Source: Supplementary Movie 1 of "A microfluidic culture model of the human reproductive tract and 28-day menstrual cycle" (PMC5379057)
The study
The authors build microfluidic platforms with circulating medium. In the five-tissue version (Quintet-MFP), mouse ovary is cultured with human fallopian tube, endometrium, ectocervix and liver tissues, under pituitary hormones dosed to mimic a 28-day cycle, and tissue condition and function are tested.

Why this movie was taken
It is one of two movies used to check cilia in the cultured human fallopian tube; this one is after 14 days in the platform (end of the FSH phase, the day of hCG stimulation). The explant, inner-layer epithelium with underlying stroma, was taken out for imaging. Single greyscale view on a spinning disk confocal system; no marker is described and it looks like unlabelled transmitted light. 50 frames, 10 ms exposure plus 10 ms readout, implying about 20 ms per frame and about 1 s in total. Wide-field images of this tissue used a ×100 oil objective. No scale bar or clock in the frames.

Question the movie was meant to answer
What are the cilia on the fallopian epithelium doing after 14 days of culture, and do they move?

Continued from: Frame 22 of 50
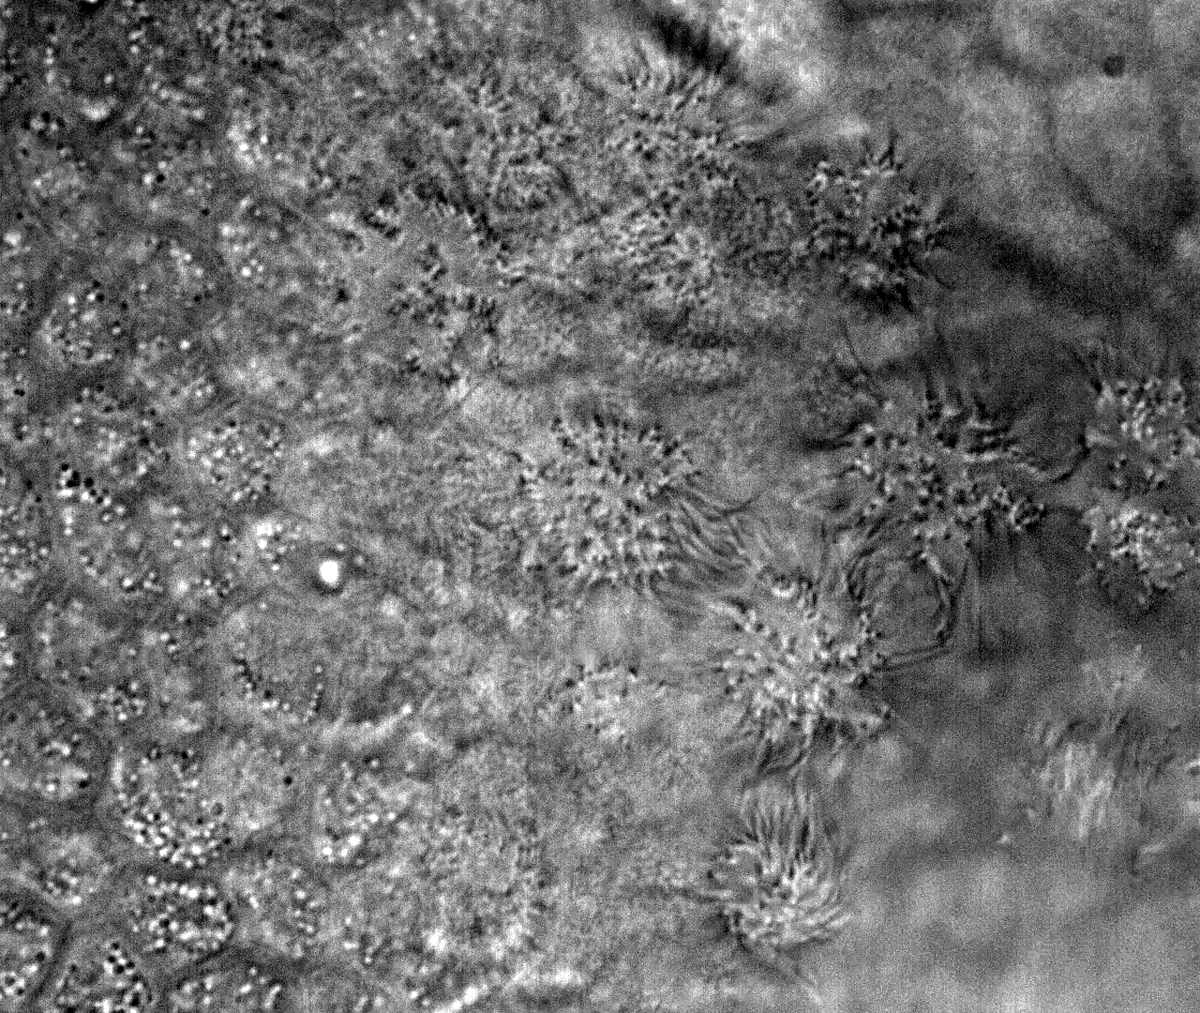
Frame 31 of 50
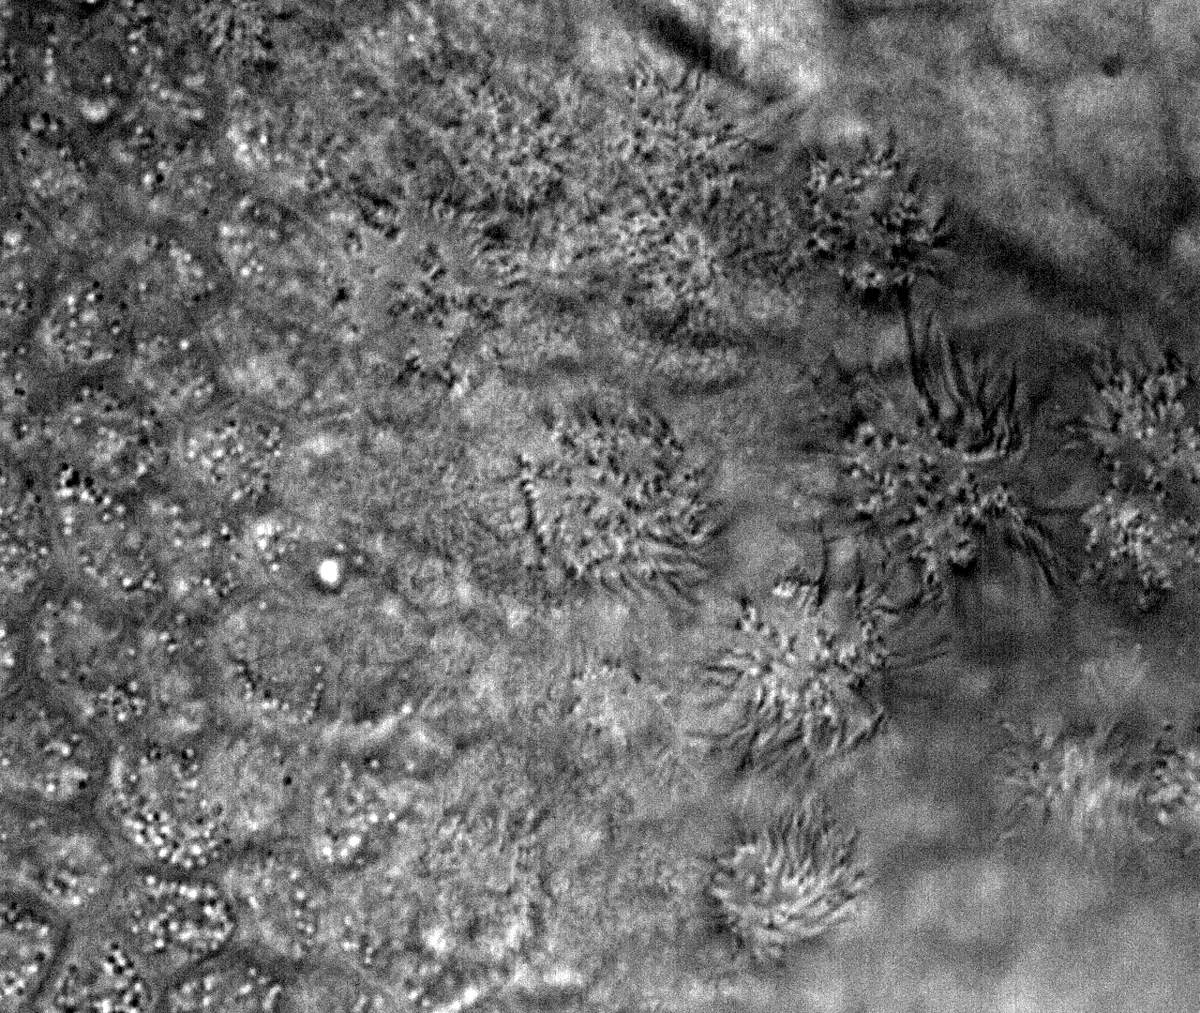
The epithelium keeps beating steadily, with each cell on its own schedule. The outlying tuft was compact dots at frame 23, held long shafts out around frames 28–29, nine frames after it last did so, and is blurred in mid-sweep now; it keeps about 180 ms, or 5.5 Hz. The small tuft lowered the sheaf it raised near frame 20 and has re-extended it, a cycle of about 220 ms (4.5 Hz). The dense round tuft withdrew its bundle and is starting to push shafts out again, some 14 frames after its last extension, or 280 ms (3.5 Hz). The splayed cell's sideways bundle was out from about frame 24 to 28; with frames 1 and 14, that gives about 260 ms (3.8 Hz). Neighbours in the same medium therefore run at different rates, which points to control within each cell or its immediate surroundings.

On the upper neighbour, the fan came out at about frame 26, and the far-margin bundle swept up between frames 29 and 30, about three frames later, the same order and delay as in the previous cycle. Stroke timing is therefore probably set sector by sector within this one cell.

The splayed cell's slow pair only swayed slightly, even after the neighbour's curved shafts pulled away, so contact alone probably does not explain its small movement; weak dynein activity or coverslip drag might.

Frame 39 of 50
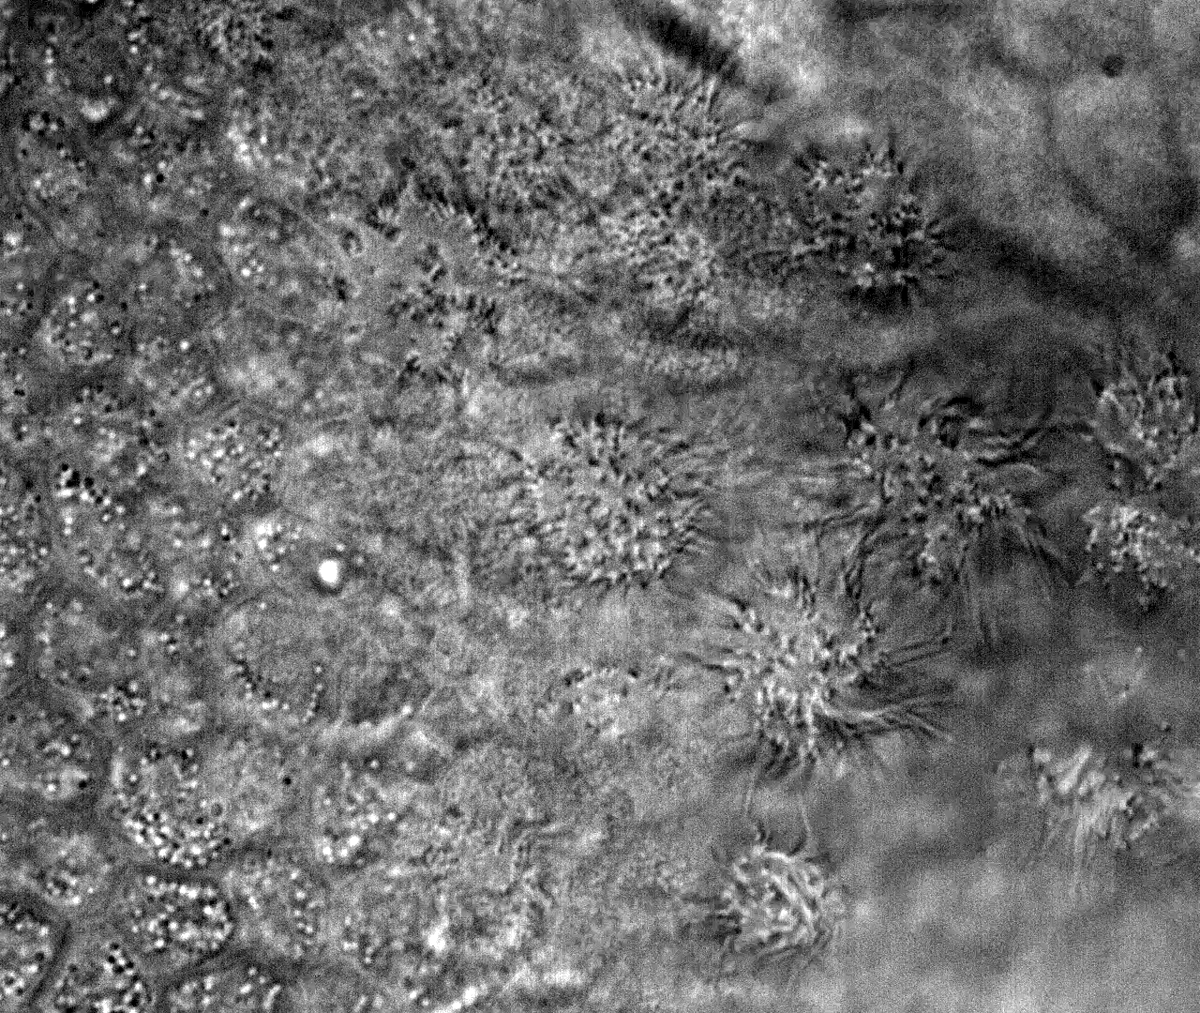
The epithelium is still beating without visible slowing or loss of active cells. The outlying tuft was compact dots again at frames 32–33 and had its long shafts out around frames 37–38, about nine frames after frames 28–29, which again fits 180 ms, or 5.5 Hz. The splayed cell's sideways bundle began to come out at frames 36–37, some 13 frames after it started out at frame 24. It has therefore kept the same 260 ms cycle since the start, and the slower rate looks like a stable property of this sector, not hesitation.

This bundle was fully out by frame 38, within about 40 ms, then held nearly the same curve through frame 39. The dense round tuft pulled its bundle in between frames 36 and 38, and the upper neighbour's far-margin shafts had folded by frame 35. Fast sweeps separated by slower phases or pauses probably reflect changing dynein activity along the axoneme, though movement out of focus could exaggerate the contrast.

The slow pair is still held out, with its tips now hooked against a thin neighbouring shaft, so intermittent contact may add to its restraint. Its tips sway by only a small fraction of their length. Cell borders and granules remain fixed.

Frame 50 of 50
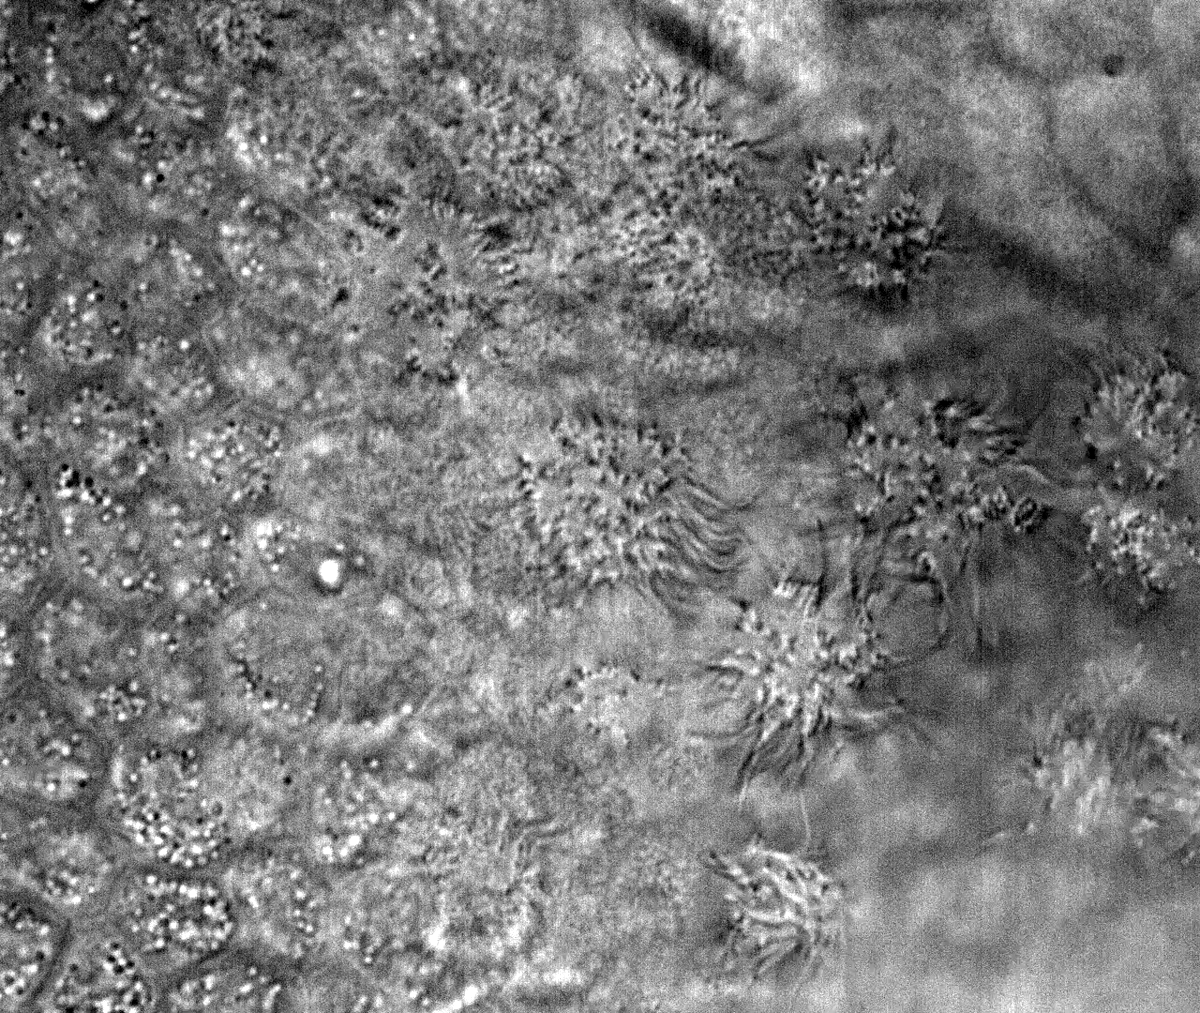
The cilia keep beating to the end of this one-second record, so the explant still has working motile cilia after 14 days. The outlying tuft drew in to compact dots at frames 41–42, about nine frames after its last return, threw its shafts out again around frames 46–47 and is now smeared, once more fitting roughly 180 ms or 5.5 Hz.

Other sectors keep their own timing. The upper neighbour's fan was out for a fourth time, about frames 40–45, and its straight far-margin shafts followed about three frames later and folded in between frames 46 and 48. The dense round tuft pushed a parallel, curved bundle toward the splayed cell more gradually over several frames. The small tuft raised its sheaf by frame 43, held it for about four frames and had lowered it by 48. Fast folding beside slower extension probably reflects dynein activity at different stroke phases, although tilt through focus contributes. The crowded ciliated cells farther from the splayed tuft, next to the granular cells, also beat, but slowly: their shafts return only every 17 frames or so, about 340 ms (2.9 Hz).

The slow pair has faded, leaving one shaft clear, while a neighbour's curved shaft again arcs into its place; contact or a tilt out of focus could explain this. Cell borders and granules stayed fixed. Active beating is clear, but a travelling wave, fluid transport and any hormone effect are not shown.

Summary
Multiciliated cells in this human fallopian tube explant kept beating throughout the roughly 1 s record, after 14 days on the chip. In motile cilia generally, ATP-fuelled dynein slides the axoneme's microtubule doublets, and anchored basal bodies help turn sliding into bending. Here the shafts swept while the cell borders, granules and tuft-centre dots stayed put.

Movement was visible by frame 2 (20 ms) and repeated by frame 14 (about 260 ms). Each tuft kept a steady rhythm, but the rhythms differ. The outlying tuft cycled about every 180 ms (5.4 Hz), the small tuft at the lower margin every 220 ms (4.5 Hz), the dense round tuft every 280 ms (3.5 Hz), and the crowded cells beside the granular cells every 340 ms (2.9 Hz).

The upper neighbour's fan was held out near frames 1–5, 13–17, 26–30 and 40–45, and the splayed cell's sideways bundle near frames 1, 12–14, 24–28 and 37–41; both cycle every 260 ms (3.9 Hz). On the upper neighbour's lower lobe, cilia seen end-on near frames 1–4, 14–18, 27–31 and 42–46 hung down as long shafts for much of the time in between. Parallel bundles often moved together within a cell sector, but no wave crossed the epithelium, and activity showed no overall decline.

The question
The cilia are present and they beat. The movie answers this clearly: frames 1–5 show shafts bending beside stationary cell bodies, and the fan comes out four times. Repeated strokes, fixed anchors and different rates on neighbouring cells make drift or one shared current poor explanations, although neighbours could push individual shafts passively.

It answers only partly how well they work. The 2.9–5.4 Hz estimates depend on the inferred 20 ms interval, and the slowest cells give only two or three cycles. Beat frequencies of 5.3–5.8 Hz are reported for human tubes without tubal endometriosis (PMC5948789), so several tufts here are slower; imaging temperature, donor and coverslip drag are unknown, so this is not evidence that culture harmed them. Day 21 tissue, in the companion movie, also beats, with a similar spread between tufts. Fluid transport, a travelling wave, the fraction of cells beating, change from day 0 and any hormone effect are not shown.

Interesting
1. *Different rhythms on different cells.* Rates range from about 2.9 to 5.4 Hz across one field and hold steady within a tuft. All these cells share the medium, so its temperature, pH or hormone content cannot alone explain the spread. ATP, calcium, cilium length or local drag could differ. I'm confident of the difference, but not of the cause. Longer high-speed recordings with calcium imaging and altered viscosity would test it.

2. *A prolonged hold in each fan cycle.* The shafts stay out for about 5–6 of 13 frames (100–120 ms) in each of four cycles, with no clear lengthening. This could be a slow or resting phase of the stroke, or drag from the coverslip. The hold is clear; its cause is not. Side-view imaging without compression would help.

3. *A fixed delay within one cell.* On the upper neighbour, the far-margin bundle rises about three frames (60 ms) after the fan in every cycle, and the two point away from each other. Neighbouring cilia in other ciliated tissues beat with small phase shifts that make metachronal waves (PMC9680496), so this may be a short wave within one tuft. It may instead be geometry, with one stroke tilting opposite edges into view at different times, or a tuft splayed by compression. I'm sure of the delay but unsure of the reason; faster imaging at several focal depths, basal-foot staining and bead tracking of flow would separate these.

